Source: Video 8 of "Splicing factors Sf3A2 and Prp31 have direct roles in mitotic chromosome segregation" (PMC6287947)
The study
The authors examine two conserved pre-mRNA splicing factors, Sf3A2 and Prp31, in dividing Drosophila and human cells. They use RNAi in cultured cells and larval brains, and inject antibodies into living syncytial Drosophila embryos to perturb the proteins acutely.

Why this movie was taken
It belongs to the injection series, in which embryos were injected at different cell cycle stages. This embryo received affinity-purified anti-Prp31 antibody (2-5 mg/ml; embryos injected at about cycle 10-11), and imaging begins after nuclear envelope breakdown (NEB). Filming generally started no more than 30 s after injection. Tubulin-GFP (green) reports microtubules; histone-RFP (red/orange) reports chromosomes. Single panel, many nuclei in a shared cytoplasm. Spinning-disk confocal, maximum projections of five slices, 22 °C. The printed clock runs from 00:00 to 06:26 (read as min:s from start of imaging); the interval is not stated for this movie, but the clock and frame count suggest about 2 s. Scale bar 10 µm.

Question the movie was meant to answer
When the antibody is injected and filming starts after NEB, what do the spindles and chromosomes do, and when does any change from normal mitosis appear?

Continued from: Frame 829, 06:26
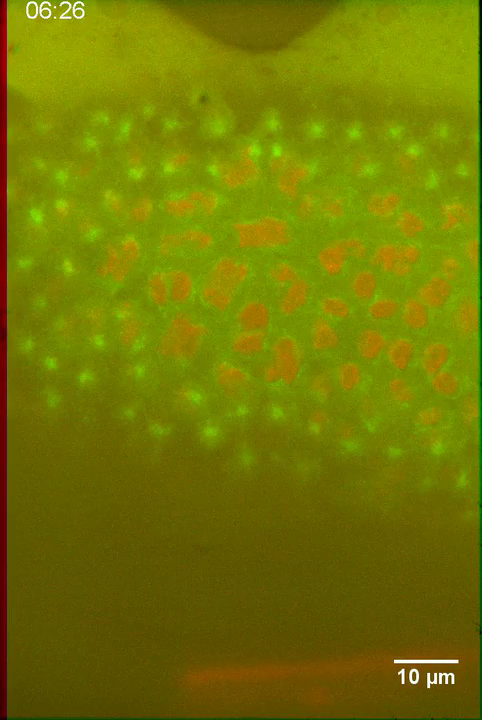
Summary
In this syncytial embryo, nuclei share one cytoplasmic cell cycle, while each spindle must attach, align and separate its own chromosomes. At 00:00 most spindles were already bipolar, with chromosomes loosely grouped at the equators. By 01:28 tubulin-GFP bundles still ran from the poles, but the plates had loosened slightly, from about 2.6 to 3.4 µm deep, and some chromosomes lay well toward one pole. From about 01:44 anaphase swept broadly from right to left over about a minute. Chromatin stretched poleward to about 6–8 µm and the poles parted by 1–2 µm in several spindles, but most nuclei did not form two well-separated sets. The stretch then stalled and often collapsed as spindle fibres disassembled, leaving asters.

By 03:54–04:26 the chromatin had decondensed into large lobed single nuclei or closely spaced, often unequal pairs. Short axial tubulin bundles appeared in some nuclei around 02:34–03:18, but no robust central spindle formed. From about 04:20, first on the right, nuclei excluded tubulin-GFP, evidence of rebuilt envelopes around misshapen nuclei. They kept these shapes to 06:26, so the cytoplasmic cycle advanced although segregation failed. Brief dips of either marker across the whole field were imaging changes.

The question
The movie answers this well for timing, less well for mechanism. After anti-Prp31 injection, spindles stay bipolar and anaphase begins without an obvious long delay. Ragged plates at 00:00–01:28 are not diagnostic, because the mock-injected embryo of the same study has ragged plates of similar depth, about 3.5 µm, on longer spindles. The first clear departure from normal comes in anaphase, about 02:30–03:06: chromatin there moves poleward by about 0.05–0.08 µm/s on each side and stalls, whereas control chromatids move about 0.1 µm/s, as reported for cycle 12 (PMC3080273), and part within about 40 s. The failure is unmistakable by 03:54. The anti-Prp31 embryo filmed from before NEB also ends with many undivided masses. Onset within minutes favours a direct mitotic role over loss of spliced transcripts. Mock injection makes needle damage a poor explanation, but off-target antibody binding remains possible. Kinetochores are unmarked, so faulty attachment is an inference.

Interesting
First, mitotic exit proceeded although segregation failed. The checkpoint may be weakened, satisfied by faulty attachments, or too weak to hold exit in this shared cytoplasm. Imaging Mad2 or BubR1 at kinetochores alongside cyclin B-GFP would test it.

Second, close pairs look commoner on the right, where exit came first, and undivided masses farther left. Right-hand nuclei may have been further advanced when antibody arrived, or received less of it. I am only weakly sure, since both sides contain both outcomes and the left margin is out of focus. Fluorescent antibody and injection from different sides would separate dose from stage.

Third, poles began to part and then drew back, with only faint, short-lived bundles between the chromatin masses. Anaphase B may lack enough organised antiparallel microtubules, as a direct effect or because unseparated chromatin held the poles together. Focus and drift limit the pole measurements, so confidence is moderate. Feo-GFP or Klp61F imaging, with antibody injected at anaphase onset, would help.

